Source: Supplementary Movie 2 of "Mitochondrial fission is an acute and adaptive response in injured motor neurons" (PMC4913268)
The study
The authors made transgenic mice in which an Atf3 regulatory element switches on mitochondria-targeted GFP and Cre recombinase in neurons after nerve injury. Crossing them with floxed Drp1 mice gives Drp1 CKO mice, in which the gene for Drp1, a protein needed for mitochondrial fission, is deleted in injured neurons. They cut the sciatic nerve and study the mitochondria and the neurons afterwards.

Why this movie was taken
It is the Drp1 CKO recording at 3 days after injury, to be compared with Atf3:BAC Tg controls (Drp1 intact) and with recordings at 7 days. The proximal region of the injured sciatic nerve was exposed in an anaesthetised mouse and filmed by confocal microscopy in a single focal plane. Green is GFP in the mitochondria of injured neurons. Single panel; images recorded every 5 s; no clock or scale bar is visible in the frames supplied, and the playback sampling is not stated.

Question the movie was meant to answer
Do mitochondria in injured axons lacking Drp1 move at 3 days after injury, how do they move, and what lengths are the moving and stationary ones?

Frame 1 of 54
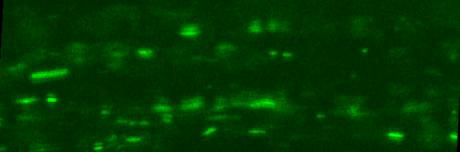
Injured axons run side by side through this stretch of sciatic nerve, proximal to the cut and so still connected to their cell bodies. The axons are unlabelled; only their mitochondria carry GFP, because injury switched on the Atf3 element, so uninjured axons and Schwann cells should stay dark. From other work, axonal mitochondria ride microtubules, outward on kinesin-1 and back on dynein, through Miro/TRAK adaptors, while many stay anchored where ATP and calcium buffering are needed. Drp1 assembles around mitochondria and constricts them; without it, fusion goes largely unopposed and they tend to lengthen, possibly becoming harder to transport. The same injury response drives Cre, so Drp1 loss begins only after the cut, and at 3 days some protein made earlier may persist.

The mitochondria are still discrete and mixed in length: one long, straight rod lies among many short rods and near-round dots, all lined up with the nerve's axis as expected inside narrow axons. So the population is not uniformly elongated, although hazy profiles lie outside the focal plane, and a tilted mitochondrion would look shorter than it is. Some extended signals could also be several mitochondria overlapping. One frame cannot separate moving from anchored mitochondria; displacement along an axon in later frames will.

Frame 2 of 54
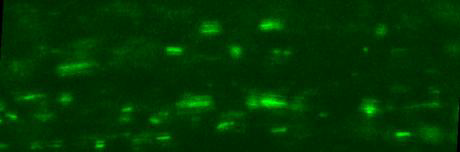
Motors are probably already carrying mitochondria along several axons. The long rod advances about three-quarters of its own length, and short mitochondria in neighbouring axons go the same way by broadly similar distances, while a small dot, a pair of dots beside a moving neighbour, and the out-of-focus haze between axons shift by less than a tenth of that rod's length. A nerve sliding, breathing or being stretched would carry these still bodies along too, so tissue motion accounts for only a small part of the displacement. One step cannot exclude mistaken matches, because the mitochondria are crowded and each moves far between images. Kinesin or dynein could be driving it; the direction of the cell body is unknown.

The long rod keeps roughly its length but blurs while others sharpen, so the nerve has probably moved a little in depth. For that reason, two adjacent mitochondria giving way to one clearer short rod is not good evidence of fusion. Nothing here yet establishes fission or fusion.

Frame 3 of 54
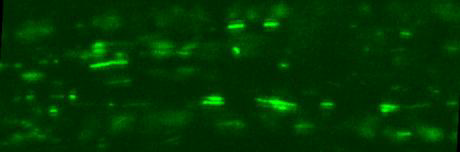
Transport continues the same way against a nearly still nerve. The long rod advances by almost its own length, and mitochondria in several other axons have apparent matches offset in the same direction, while a compact mitochondrion and a small dot stay almost in place. Movers and unmoved mitochondria lie close together, and the small shift shared by the dim background is far too little to explain the rod, so motors fit better than sliding axons. With many mitochondria appearing or vanishing at once as the focus changes, some of the other matches could be mistaken identities.

The long rod sharpens without clearly changing length, so it shows no division here. Nearby, a broad signal resolves into two parallel rods lying side by side. Refocusing explains this better than fission, which would usually leave daughters end to end in so narrow an axon.

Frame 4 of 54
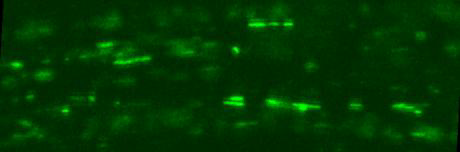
Mitochondria in separate axons are being carried the same way at similar speeds while the tissue around them hardly moves: the long rod, the parallel pair and several short rods or dots each advance by about three-fifths of the long rod's length or somewhat more. Matching speeds need not mean sliding, because the same type of motor would give similar runs, and the hazy mitochondria outside the focal plane keep their places. The parallel rods keep their spacing and lengths, supporting two mitochondria lying side by side.

One compact mitochondrion holds position, shape and sharpness as others pass, as expected of one that is paused or anchored.

The overlapping signal farther along now looks like two end-to-end mitochondria, its rear part lagging the others. Unequal transport is likely, but refocusing could contribute. Similarly, a third short profile appears between two rods, probably entering focus; neither rod clearly divided, so fission remains unproven.

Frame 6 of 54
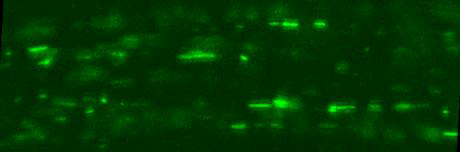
The long mitochondrion now outruns the others in view: over both steps it travels about twice as far as short mitochondria in the axon nearest the edge, nearly its own length each time, while the background haze stays within a small fraction of that. Motors carrying each organelle separately explain such different distances. The rod also closes the gap to a fainter short mitochondrion ahead, then reaches or overlaps it. Because its length barely changes, this looks more like passing or overlap than fusion. Being long does not prevent fast transport at this stage. Its direction relative to the cell body is unknown.

The parallel pair also seems to separate: one rod lags while its partner probably advances toward the next mitochondrion, though the partner could simply have defocused.

The compact mitochondrion I saw holding position stays put at first, then shifts both along and across the nerve, so it was probably paused rather than firmly anchored. No fission is evident.

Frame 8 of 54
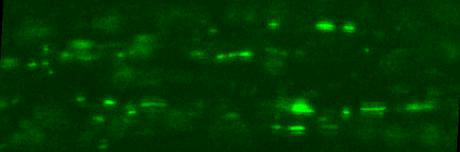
Motors keep advancing mitochondria the same way past others that stay put. In the axon at one edge, a rod and a short mitochondrion travel ahead while a dim one beside the rod's starting point holds its place. At the opposite edge a fast, short mitochondrion overtakes a nearly fixed faint one. A small dot and the hazy profiles elsewhere also barely shift, so the nerve itself is almost still along its length.

The long mitochondrion advances by about half its length per step, slower than just before and no faster than many short ones, so length alone is not preventing movement. It briefly looks longer, then beaded with a faint profile left behind; passing over a stationary mitochondrion explains this without fission. One rod likewise merges with a bright, slower neighbour and seems to emerge ahead, suggesting passing rather than fusion. The common direction may be kinesin-driven transport toward the cut, but the nerve's orientation is unknown.

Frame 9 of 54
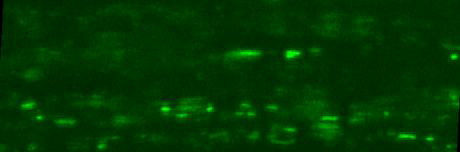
The nerve shifts in depth here, so that the focal plane cuts a different layer of mitochondria in most axons in a single step. The large bright mitochondrion, the leading rod and short mitochondrion in the edge axon, and the paired rods all vanish, while unfamiliar rods and dots appear across the nerve. No single shift along or across the nerve realigns the two sets. Simultaneous loss and formation of so many mitochondria is biologically implausible, so this is neither fission nor fusion.

The long rod is the exception. It continues in the same axon, advancing a little under a third of its length without changing that length, a further slowing of the run it was already making; so it is most probably the same mitochondrion, still moved by motors. A dot at the far end of its line, faintly visible at the same place in the first image, is now sharp, which fits refocusing rather than a jump to another stretch of nerve. The mitochondria now in view again mix short rods and dots with a few longer rods, so elongation at 3 days still looks incomplete.

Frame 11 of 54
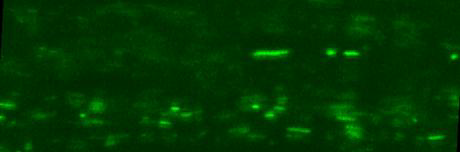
Motors are probably carrying mitochondria along several axons in the same direction, at individually different speeds. The long mitochondrion advances about a quarter of its own length, then nearly half, keeping its length while briefly losing focus. So an elongated mitochondrion seems able to move, though it gains less ground than the shorter pair ahead. In the axon at the edge of the nerve a rod advances steadily, as does a small dot nearby, while a bright dot farther ahead in the long one's line hardly shifts. That fixed neighbour argues against sliding of the whole nerve, without excluding slip between axons.

Ahead of the long mitochondrion, a compact, two-lobed profile becomes an end-to-end signal and then a separate dot and rod. This resembles fission, but the lobes were already offset, so two overlapping mitochondria moving apart at different speeds is more likely; residual Drp1 could still permit division. Other small profiles fade or appear too quickly to track reliably.

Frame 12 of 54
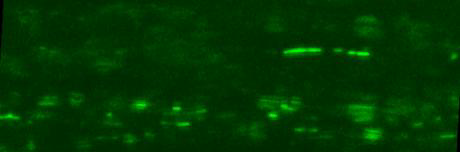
Motors now carry the long mitochondrion faster than the shorter ones ahead of it: it advances by about four-fifths of its own length, keeping that length, and closes most of the gap. This revises my earlier suggestion that it gains less ground, and suggests its speed varies between steps rather than being fixed by its length. A bright dot farther along its line and another dot among the crowded axons hardly shift, while the edge-axon rod moves a more modest distance the same way. These differences support transport over sliding of the whole nerve.

Ahead of the long mitochondrion, the separated dot and rod become a faint dot followed by a two-part rod. The dot may have caught the rod while another came into focus, or it may have dimmed and lagged; identity is uncertain, so neither fusion nor fission follows.

In a neighbouring axon, a rod advances slightly and now shows a gap midway. Fission is possible, but its overall span is unchanged and it has dimmed, so partial defocus or two abutting mitochondria fit too.

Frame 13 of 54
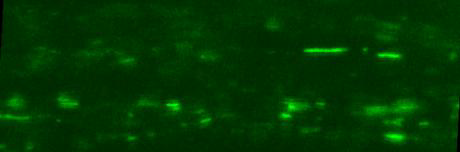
Mitochondria keep moving the same way along several axons, probably on motors, while a few hold position. The long mitochondrion advances about half its length; the short rod ahead goes farther still, so the gap it had been closing reopens. Its speed relative to that rod thus varies between steps, again with no clear penalty for being long.

The small dot that lay just ahead is probably now at the long mitochondrion's tip, which carries a weak extension where a slow dot would have crept. The faint dot now seen farther ahead is more likely a different, stationary one: it lies where a dot of similar brightness rested in the first eight images.

Many mitochondria in separate axons, sharp and hazy alike, advance by roughly similar amounts, but a hazy mitochondrion behind the long one's neighbours, a spot farther ahead, a dot among the crowded axons and the general haze hardly move. Similar motor speeds therefore explain the shared steps better than sliding of the nerve.

The two-part rod now looks continuous without clearly lengthening. Refocusing or the passing of a resting dot explains this better than fusion. The rod that showed a midway gap blurs, leaving fission unsupported. The crowded profiles rearrange too much to trace individually.

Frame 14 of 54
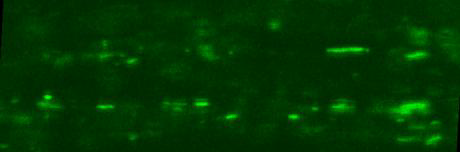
Motors probably keep carrying mitochondria along several axons in the same direction, while others stay put. The long mitochondrion again advances about half its length without shortening, and the short rod ahead goes slightly farther, as do several short mitochondria in the crowded axons. A hazy spot beside their path, a faint dot between the axon groups and a dot near the nerve's edge scarcely move. Such stationary neighbours argue against sliding of the nerve as the source of these runs.

The small dot ahead of the long mitochondrion is gone from open axon because the rod has reached it: the faint bead now at the rod's tip lies almost exactly where that dot rested. One mitochondrion meeting a stationary one on its way is the likely reading. Because the rod with its bead spans little more than the rod alone did, fusion is not supported.

In the crowded axons, two hazy mitochondria give way to one brighter compound profile. Overlap or refocusing explains this as well as fusion.

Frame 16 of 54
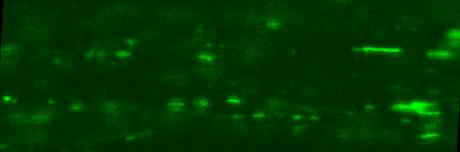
One mitochondrion now appears to travel against the stream. A bright compact one in the crowded axons takes two steps opposite to most others, each about half the long mitochondrion's length, keeping its brightness and staying in line; the long mitochondrion and several short ones advance as before and a few dots hold position. Tissue sliding cannot produce this. Opposite motors, kinesin and dynein, are the likely drivers, but which direction leads to the cell body remains unknown. A single track of three positions is modest evidence, because neighbouring mitochondria are close enough to be confused between images.

The long mitochondrion advances just under half its length per step and gains on the slower short rod ahead, so length still does not visibly limit it. The bead at its tip disappears beneath it, then a faint segment trails its rear. This is probably the small, slow dot that lay ahead at frames 11 and 12, now overtaken: the rod itself keeps its length throughout, so nothing has visibly been pinched from it, and fusion is not shown.

In the crowded axons, a rod reaches a bright cluster that barely moves, making a longer compound signal, probably by overlap rather than fusion.

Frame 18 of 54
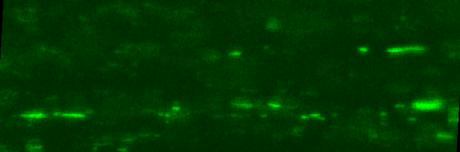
Motors continue to carry the long mitochondrion forward, in unequal steps: about a fifth of its length, then a little under half. The faint segment trailing it becomes a separate bright dot that stays almost in place as the rod pulls away. The rod is as long now as before it reached this spot, whereas division would have left it shorter, and a slowly creeping dot had been ahead of it at frames 11 and 12. It has therefore most probably overtaken a slow mitochondrion, and fission is unlikely.

The compound signal in the crowded axons separates: a thin rod emerges ahead, while the slower cluster becomes shorter and brighter. This supports my earlier overlap reading over fusion.

The opposite mover stops for one image near the end of the imaged stretch and is then lost. One short mitochondrion in the axons beyond the long one stays fixed but blurs, and several neighbours fade, so the focal plane probably shifted. Two end-to-end rods appearing in the crowded axons likely came into focus.

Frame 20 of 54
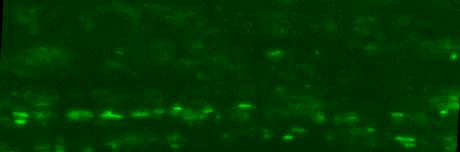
Motors carry mitochondria forward early in this interval, then the nerve shifts in depth enough to break most tracks. First the long mitochondrion advances about two-fifths of its length while blurring, and a bright, broad mitochondrion reaches the end of the imaged stretch. The two end-to-end rods advance by a large part of their length, and another rod closes on a slower one, while hazy profiles and one spot in the crowded axons hold position. The dot left behind the long rod creeps forward by about a tenth of the rod's length, as the dot once ahead of the rod also crept, which again fits an overtaken, slow mitochondrion.

Then the long rod and dot are lost, along with fixed hazy mitochondria, and a chain of short rods and dots occupies the crowded axons. Simultaneous loss of moving and stationary organelles means refocusing, not fission of the long rod. The stretch of nerve is the same: the end-to-end rods continue with another similar step, the resting spot stays, and the sharp dot at the far end, last bright at frames 9 to 12, is back in its place.

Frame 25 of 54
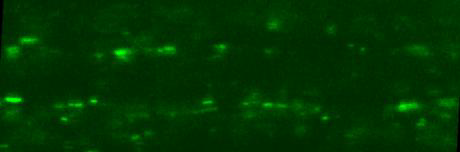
Motors most likely carry mitochondria the same way along at least two axon groups, each at its own pace. In the upper axons two short mitochondria advance throughout while the leader widens its lead. In the crowded axons a compact mitochondrion keeps advancing, but the rod beside it seems to stall and blur. A bright spot at the far end of the stretch holds position until it dims, and late on a small dot stays fixed while several neighbours move ahead, so rigid sliding of the nerve explains little of this.

Two rods in the crowded chain briefly look like one very long mitochondrion, then separate and travel on at similar lengths, the leader later pulling ahead. Abutting or overlapping fits this better than fusion followed by fission, and warns that one frame can overstate elongation.

Finally those rods fade while hazy mitochondria in both groups sharpen, so the focal plane probably shifts. No clear opposite mover is visible.

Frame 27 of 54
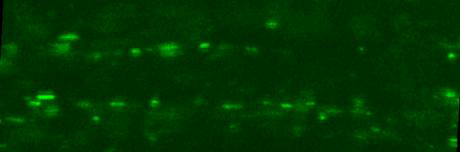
Motors most likely keep carrying mitochondria the same way in both axon groups, with unequal steps. Two rods, one in each group, cover nearly their own length per step without visibly changing length. In the upper axons, a broader mitochondrion behind one of them covers more ground and nearly draws alongside. Meanwhile a faint mitochondrion in the same upper line, a compact one beyond it near the nerve's edge, and a dot beside the crowded axons barely shift. Movers and near-stationary neighbours this close together again argue against rigid sliding of the nerve.

In the crowded axons, two end-to-end mitochondria briefly form one long signal, then part: the front one travels on at a similar pace while the rear one slows and blurs. They were already separate before, so abutting or overlap explains this better than fusion followed by fission. A small dot ahead widens its lead, so speed here is set locally for each organelle, probably by its own motors and attachments. Farther along, the crowded profiles rearrange too much to trace, and I see no clear opposite mover.

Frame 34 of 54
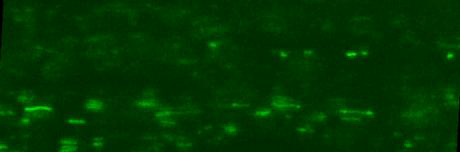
Two mobile rods, one in each axon group, run forward and then slow, while mitochondria near them hold position; this fits motors losing drive or meeting resistance, though the cause is not visible. The upper rod passes a slower compact mitochondrion. A compact mitochondrion near the nerve's edge and a small dot ahead stay put until late, so nerve sliding cannot account for these runs. The lower rod's likely match overlaps a neighbour, then stalls as a shorter, brighter body. Overlap, tilt or shape change could explain this; neither fusion nor fission is shown.

The focal plane then probably shifts, because movers and the near-edge mitochondrion blur or vanish together as four dots sharpen in the upper axons. Over the last step these dots appear to advance unequally, the rear two spreading and the front two converging, as expected if each is driven separately.

A long, gently curved mitochondrion is now visible in the crowded axons, but it was probably entering the imaged stretch, so its length is not evidence of elongation during filming.

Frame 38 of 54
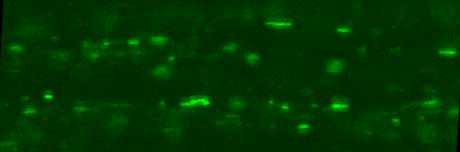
Motors most likely start, stall and carry mitochondria individually, all the runs I can follow going the same way. The long curved mitochondrion moves almost its own length in each of two steps, then stops and blurs. A compact one ahead keeps running throughout, while a small one behind waits for three steps before setting off. In the upper axons the rear dot creeps and the next slows, but the converging front pair becomes a single hazy, then rod-like signal that keeps its pace past a dot's former resting place. Runs and pauses this unsynchronised argue further against rigid nerve sliding. Length does not explain the stall, since the long mitochondrion had just run quickly; lost motor drive or local anchoring is a guess.

The compact runner sharpens into a rod, then a longer, stepped profile. Two mitochondria travelling side by side, or distortion of one moving during the scan, fit better than elongation or fusion. The merged front pair could likewise be overlapping. Hazy bodies sharpen along the nerve's edge as others fade, so focus is still changing.

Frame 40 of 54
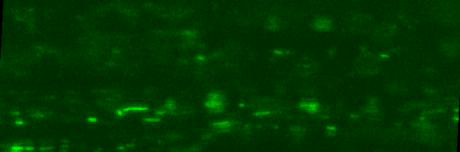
Motors probably carry mitochondria at individual speeds until the last step, when a change in the nerve's depth takes most upper axons out of focus. The clearest event is in the upper axons nearest the edge. A single rod gives way to a shorter rod that travels ahead and a small mitochondrion left within its former span. The small one then holds position while the leader advances further, though both blur. It lies just where a compact mitochondrion had rested at frames 14 to 19 and 25 to 32, before the mover arrived. The longer rod was therefore probably a moving mitochondrion overlapping a resting one, and their separation is passing, not fission.

In the crowded axons, the stepped profile creeps forward, then probably defocuses into a rounded haze; that is not rounding up of the organelle. Behind it, a gently bent long mitochondrion appears where an elongated blur could have advanced and sharpened, so it was probably already long. A compact neighbour moves forward in both steps. Many tracks break, so I would claim no reversal or fusion.

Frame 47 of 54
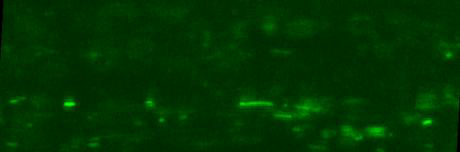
Motors most likely carry mitochondria individually here too, all the runs I can follow going one way, between two shifts of the nerve's depth that replace much of the in-focus population. The best control is one small mitochondrion in the upper axons. It is hazy at first, sharpens and holds position while a chain of short mitochondria pauses, then advances toward it and its leader draws past, and it blurs again in place. Its fixed position argues for refocusing of that region and against rigid sliding. Nearby, a small dot keeps running in unequal steps while a short rod creeps, accelerates, then slows, so speed remains organelle-specific.

In the crowded axons, a bright rod seems to become one long mitochondrion, then resolves into two rods travelling on with a dimmer one alongside. Abutting fits better than fusion followed by fission. The straight long mitochondrion seen at the end may be a faint, two-ended profile that advanced and sharpened, but its identity is uncertain, so elongation is not shown.

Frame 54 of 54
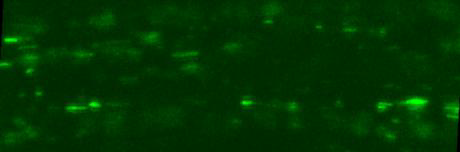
Motors most likely still carry mitochondria individually at the end, after another depth change takes the straight long mitochondrion out of focus following a short advance. In the crowded axons a compact mitochondrion then runs steadily, gaining on one ahead that only creeps, while a rod in the upper axons covers similar ground per step without clearly shortening. A hazy body in front of that rod and a small mitochondrion near the edge hold position, which argues against rigid sliding.

At the far end of the crowded axons, one mitochondrion passes alongside a near-stationary one and travels on. Followers then close on the stalled one, and the chain condenses into a single brighter, shorter signal. Overlapping GFP explains this better than end-to-end fusion, which should lengthen the organelle.

Across the recording, long and short mitochondria both move at 3 days, nearly all one way; remaining Drp1 may explain the mixed lengths. Neither fission nor fusion is established.

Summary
Injured axons move mitochondria along microtubules; in other axons, kinesin carries them outward, dynein inward, and anchoring holds some still. The axons here may be motor or sensory, since an Atf3-driven Cre acts in both after injury [PMC6464513]. Drp1 deletion begins only after injury, so some Drp1 may remain at day 3. Times assume each frame is one 5 s image, giving about 4.4 min in total.

Mitochondria advance past a nearly still nerve from the first step. Resting mitochondria shift little along the nerve over minutes, while movers cover much more in one step. The nerve instead moves in depth: a second layer is in focus at frames 9–11, 20–24, 33–36 and 47–50 (40–50, 95–115, 160–175 and 230–245 s), and resting mitochondria return to their places each time. Breathing or another slow rhythm is a guess. One long mitochondrion can be followed through the first change (frames 1–19, 0–90 s), covering about ten of its own lengths in steps of about a fifth to nine-tenths. Later, long and short mitochondria ran, slowed or paused individually (frames 20–54). Neither fission nor fusion was established.

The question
Partly answered. Mitochondria do move at 3 days, almost all one way along the axons, at unequal speeds and with pauses. A long rod, roughly two to three times the length of many short ones, advanced without shortening; short ones advanced at similar speeds (frames 1–8, 25–27). One compact mitochondrion probably moved the opposite way at frames 14–16. Stationary mitochondria were mostly dots or compact bodies, but a long one stopped around frames 36–38. Mobility therefore did not visibly depend on length. The control recording at 3 days shows the same one-way bias, so the bias need not come from Drp1 loss. At 7 days the control still shows a one-way stream, whereas most bright mitochondria in the CKO recording stay in place. These are single recordings; absolute lengths and speeds and direction relative to the cell body need calibration and orientation.

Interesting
First, transport is strongly one-sided. It could be net supply toward the cut or return to the cell body. I am confident of the bias within this field, not its meaning. Marking the nerve's orientation and making kymographs in control, CKO and uninjured axons (with a separate label) would test it.

Second, a compact mitochondrion near the nerve's edge stays in one place almost throughout, and others gather at a slow or stalled one far along the crowded axons (frames 47–54). These could be local docking sites. Nodes are a less obvious choice, because mobile mitochondria did not accumulate near them in mouse saphenous nerve [PMC3876979]. Labelling nodes, axonal calcium and syntaphilin would help.

Third, small mitochondria appear behind longer rods (frames 16–18 and 38–40). Passing explains both: the first rod kept its length and had a slow dot ahead of it, and the second small mitochondrion lay where one had already rested. I am fairly confident these are not divisions. Photoconverting single mitochondria during fast volumetric imaging, with Drp1 measured in GFP-positive axons, would show whether any fission remains.

